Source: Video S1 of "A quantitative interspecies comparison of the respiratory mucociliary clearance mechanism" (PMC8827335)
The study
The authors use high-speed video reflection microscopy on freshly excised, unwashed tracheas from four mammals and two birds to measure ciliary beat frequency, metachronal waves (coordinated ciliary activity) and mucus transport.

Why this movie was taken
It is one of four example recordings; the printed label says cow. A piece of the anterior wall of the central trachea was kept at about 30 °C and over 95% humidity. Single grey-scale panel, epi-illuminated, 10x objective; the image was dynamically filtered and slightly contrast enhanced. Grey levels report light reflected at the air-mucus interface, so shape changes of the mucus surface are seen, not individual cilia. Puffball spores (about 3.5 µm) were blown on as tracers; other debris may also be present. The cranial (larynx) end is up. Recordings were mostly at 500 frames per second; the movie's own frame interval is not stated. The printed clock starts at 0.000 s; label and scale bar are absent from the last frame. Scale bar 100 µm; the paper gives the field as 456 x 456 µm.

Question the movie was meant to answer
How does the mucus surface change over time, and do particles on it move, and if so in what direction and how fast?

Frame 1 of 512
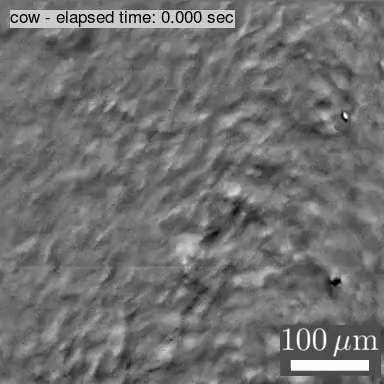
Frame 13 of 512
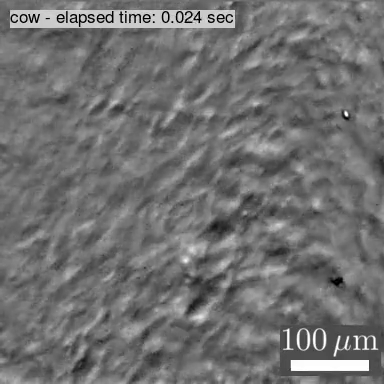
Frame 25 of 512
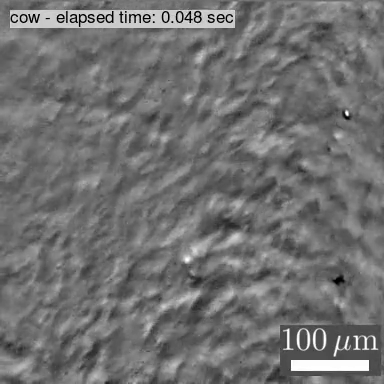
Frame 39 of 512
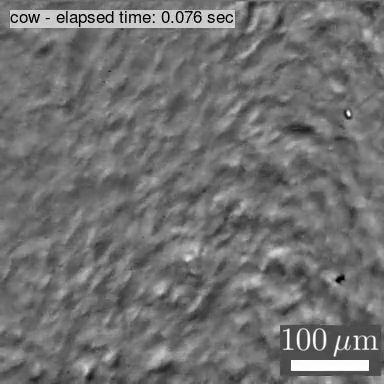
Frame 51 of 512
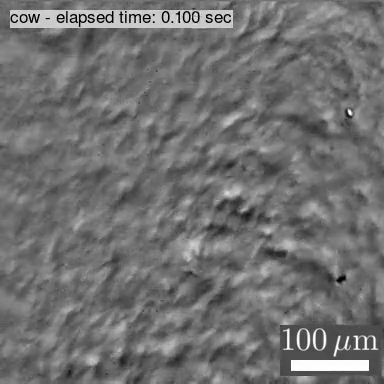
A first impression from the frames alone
The particle's beat rhythm may be shifted too little for a simple travelling wave. Notes: the dark particle's backslides begin near 0.18, 0.28, 0.38, 0.59, 0.67 and 0.79 s. If one unlisted backslide fell between 0.38 and 0.59 s, that is six cycles in about 0.61 s, close to 9.8 Hz. Fixed tissue sites recur after about 0.096 s, or 10.4 Hz. Established physics: an object moving with a wave sees a lowered frequency. With relief moving five to seven times faster than mucus in the same direction, the particle should see roughly 14-20% fewer cycles, about 8.3-9.0 Hz. The apparent drop is nearer 6%. Inference: near the particle the wave may be faster, travel at an angle, or be partly standing, so that the measured relief speed is not the true metachronal phase speed. Timing errors of a few frames and local frequency differences limit confidence.

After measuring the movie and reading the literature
Particle beats slower than tissue, roughly as expected
One of two specks tracked on cow windpipe mucus bobs about 7% slower than the tissue beside it, close to what the local wave pattern predicts, but the other speck and the sheep specks do not confirm that rule.

A particle riding in mucus with a metachronal wave should meet fewer crests per second than fixed tissue. The first reader saw a drop of 6% where relief speed implied 14-20%.

The check of the general rule came out against it. In sheep, 5 of 8 spores beat slower than local tissue, but zero shift fits better than the local phase-gradient prediction (rms 0.43 against 0.52 Hz; five cleanest 0.14 against 0.26). In the cow movie only 1 of 2 particles clearly slows. Pig has 16 of 20 tracks lower but only 2 clean; turkey is unusable.

For the dark cow particle the observation is largely right. It oscillates at 10.10 Hz in both axes, and the suspected missing cycle is present. Tissue beside its path beats at 10.9 Hz, so the drop is 0.8 Hz, or 7-8%, though only about 0.45-0.6 Hz against wider rings. Correlogram speed (254-420 µm/s) and drift of 69 µm/s would imply 16-27%, so the drop is indeed smaller than relief speed suggests.

That comparison uses the wrong speed. The mean Doppler shift follows the mean phase gradient, which along this path predicts 0.83-0.95 Hz, or 1.05-1.18 Hz from the spectrum. The wave field is broad: mean k 0.115 rad/px with spread 0.14-0.16. A simulation of similar breadth, with ω/<k> of 810 µm/s, gives correlogram speeds of only 276-362 µm/s. So the reader's idea that relief speed is not phase speed is supported; faster, oblique or standing waves at the particle are not required.

One tracer decides little: simulated tracers scatter by about 1 Hz, and 29 of 95 virtual tracers near its path beat as fast or faster. The bright particle is harder to place: 10.52 Hz, predicted drop 1.1 Hz, only 9 of 85 neighbours as fast. Relief carried with the dark particle beats at 9.1-9.7 Hz, below it. With the sheep result, this leaves open that mucus averages the wave over distance, so tracers feel longer, faster components. That mechanism is untested.

The source paper reports broad wavelets and a correlogram speed of the mean structure; its flowchart uses tracks only for transport. I found no tracer frequency there or in three other opened papers. What remains new is one clear cow particle with an ordinary-sized shift, and an unresolved hint that tracers shift less than relief.

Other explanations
1. Tracers answer to longer, faster wave components than the visible relief, because mucus averages over distance (0.25). For: bright cow particle, sheep spores nearer zero shift than predicted, dark particle above the moving relief; smoothing to 8 px lowers the predicted shift to 0.57-0.62 Hz. Against: smoothing the relief did not consistently raise its moving-frame frequency for the dark particle (peak 9.14-9.22 Hz); dark particle fits the fine-scale prediction.
2. Partly standing or backward waves (0.1): about 16% of k power projects backward, but noise and oblique wavelets contribute.
3. Wave at a large angle to the motion (below 0.05): local mean k is 19-24° off at fine scale, too little.
4. Timing error or choice of reference (0.1 as main cause): both axes agree at 10.10 Hz, but the shift shrinks to about -0.45 Hz with wider reference rings, and x half-windows range 9.5-11.0 Hz.
5. No travelling wave: rejected by the phase gradient, coherence 0.81-0.96 at 2-4 px for smoothing up to 1.5 px.

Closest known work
Nearest: PMC8827335 (opened), same movie: broad wavelets, area-averaged beat frequency, correlogram speed, tracer speed. Left as new: tracer beat frequency set against local tissue frequency and phase gradient, in one cow particle clearly.
PMC13672628 (opened, passages), same group's later method: transient wavelets correlated over about one wavelength, local correlogram speeds, wave disorder; tracers for transport speed only in passages read.
PMC9940908 (opened, passages): zebrafish nose cilia with local frequency patches and per-patch phase gradients; no carried tracer compared in passages read.
PMC5510807 (opened, passages): beads near nasal cilia, wavelength from phase slope; no Doppler comparison in passages read.
Searches showed no paper making this comparison.

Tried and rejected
Field mean as reference rejected: local frequency spans 8.4-13 Hz. First spore pass picked slow 4 Hz wandering in pig; redone with stiffer detrending and a jump filter, leaving 2 of 20. Single-sinusoid correlogram control failed through periodic ambiguity; replaced by a broad-band simulation, whose parameters were then checked against the movie. A check ran out of memory. Prediction against zero shift in sheep: zero shift fitted better; correlation 0.43 over 8 spores. Two sheep spores went the other way strongly, +0.95 and +0.65 Hz. Bright particle's second half is unreliable (9.56 Hz in y, 8.48 in x). Turkey, predicted at -2 to -3 Hz for two moving spores, gave +1.85 and -3.4 Hz at SNR about 4, not usable.

